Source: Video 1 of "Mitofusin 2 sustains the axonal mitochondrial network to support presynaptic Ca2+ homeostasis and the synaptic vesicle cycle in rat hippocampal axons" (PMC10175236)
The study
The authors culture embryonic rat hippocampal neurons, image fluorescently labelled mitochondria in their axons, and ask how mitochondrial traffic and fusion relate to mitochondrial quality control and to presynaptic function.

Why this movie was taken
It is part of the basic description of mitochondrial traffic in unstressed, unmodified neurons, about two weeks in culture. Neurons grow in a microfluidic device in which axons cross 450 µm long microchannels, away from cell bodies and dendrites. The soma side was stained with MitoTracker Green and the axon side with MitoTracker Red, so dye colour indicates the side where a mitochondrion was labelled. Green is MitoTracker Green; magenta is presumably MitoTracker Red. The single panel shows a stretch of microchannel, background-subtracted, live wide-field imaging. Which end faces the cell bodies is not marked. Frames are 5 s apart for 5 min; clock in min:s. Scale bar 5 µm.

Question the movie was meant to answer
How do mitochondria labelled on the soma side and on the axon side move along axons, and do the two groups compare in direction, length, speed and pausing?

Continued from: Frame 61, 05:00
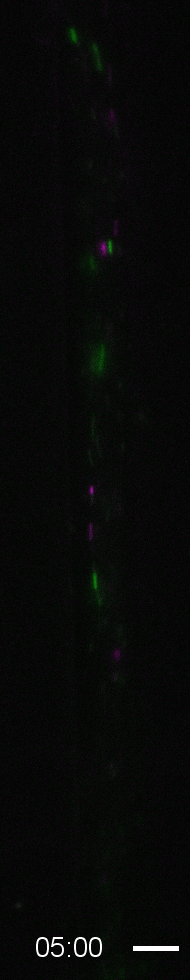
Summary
Axons supply distant regions with mitochondria through microtubule motors, probably kinesin-1 outward and dynein back, while anchors hold some in place. From 00:05, soma-labelled mitochondria mostly moved one way and axon-labelled ones mostly the other, commonly at 0.3–1.4 µm/s with frequent pauses. By 00:10 a 9 µm soma-labelled thread had left behind a short piece that had been travelling with it, probably by fission. Opposing mitochondria crossed at about 00:30, 00:35, 01:20 and 04:20, each keeping its dye and heading. The 6.5 µm thread was in contact with axon-labelled mitochondria from about 01:30 to 02:25. All separated, but the thread then carried faint axon dye along its whole length until 03:05. End-to-end contacts between soma-labelled mitochondria (00:40, 01:05, 02:00) also ended in separation. One axon-labelled mitochondrion ran about 42 µm before 04:15, stalled, and had apparently reversed by 05:00. A docked soma-labelled rod, and the piece from 00:10, held their places, as if anchored.

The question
The movie answers partly. Direction is clearest: about six soma-labelled mitochondria travelled one way, while most moving axon-labelled ones travelled the other (00:00–00:40, 01:35, 03:35–04:55). This fits export and return, but the soma end is unmarked. In a companion movie of the axon chamber, soma-labelled mitochondria also move mostly away from the channel mouths, which supports export. Exceptions include the excursions of one soma-labelled organelle and axon-labelled reversals at about 00:10 and 05:00. Length differed: moving soma-labelled mitochondria were about 1.4–6.7 µm once the thread had divided, bright axon-labelled ones about 1–2 µm (00:00, 01:35, 02:15); faint dye and defocus could bias this. Speed did not differ: median running speed was about 0.7 µm/s in both pools, though the fastest steps, near 2 µm/s, were axon-labelled (04:40). Axon-labelled mitochondria paused in about a quarter of 5 s steps and soma-labelled ones in about an eighth, but a few long stalls drive this. Few organelles, uncertain matching and one field prevent a statistical comparison.

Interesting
First, most contacts leave no visible mixing, yet the thread gains axon dye during its long contacts (01:35–02:25), while its partners gain no visible soma dye. I am confident of the gain, less of its cause: brief fusion, as in cortical axons where almost every fusion is coupled to a fission [PMC6258764], or dye leaking across a contact. The donor is uncertain. Photoactivating a matrix GFP in single, sparsely labelled axons, with and without mitofusin knockdown, would test it.

Second, the docked rod and stationary piece keep their places while traffic passes close by. They may be anchored at presynaptic sites. Their persistence is clear, but the synaptic location is a guess. Imaging a synaptic marker and depleting syntaphilin would test it.

Third, one blurred soma-labelled organelle reverses early, then from 00:55 sits beside the docked rod, making brief 1–2 µm excursions to the same side and returning each time. A loose tether fits this better than free motor competition. Other mitochondria stop or restart without visible encounters; local calcium acting through Miro, or undyed obstacles, could explain that. I am moderately sure of the behaviour, not the cause. Simultaneous calcium imaging, calcium-insensitive Miro and a label for all mitochondria could separate these possibilities.

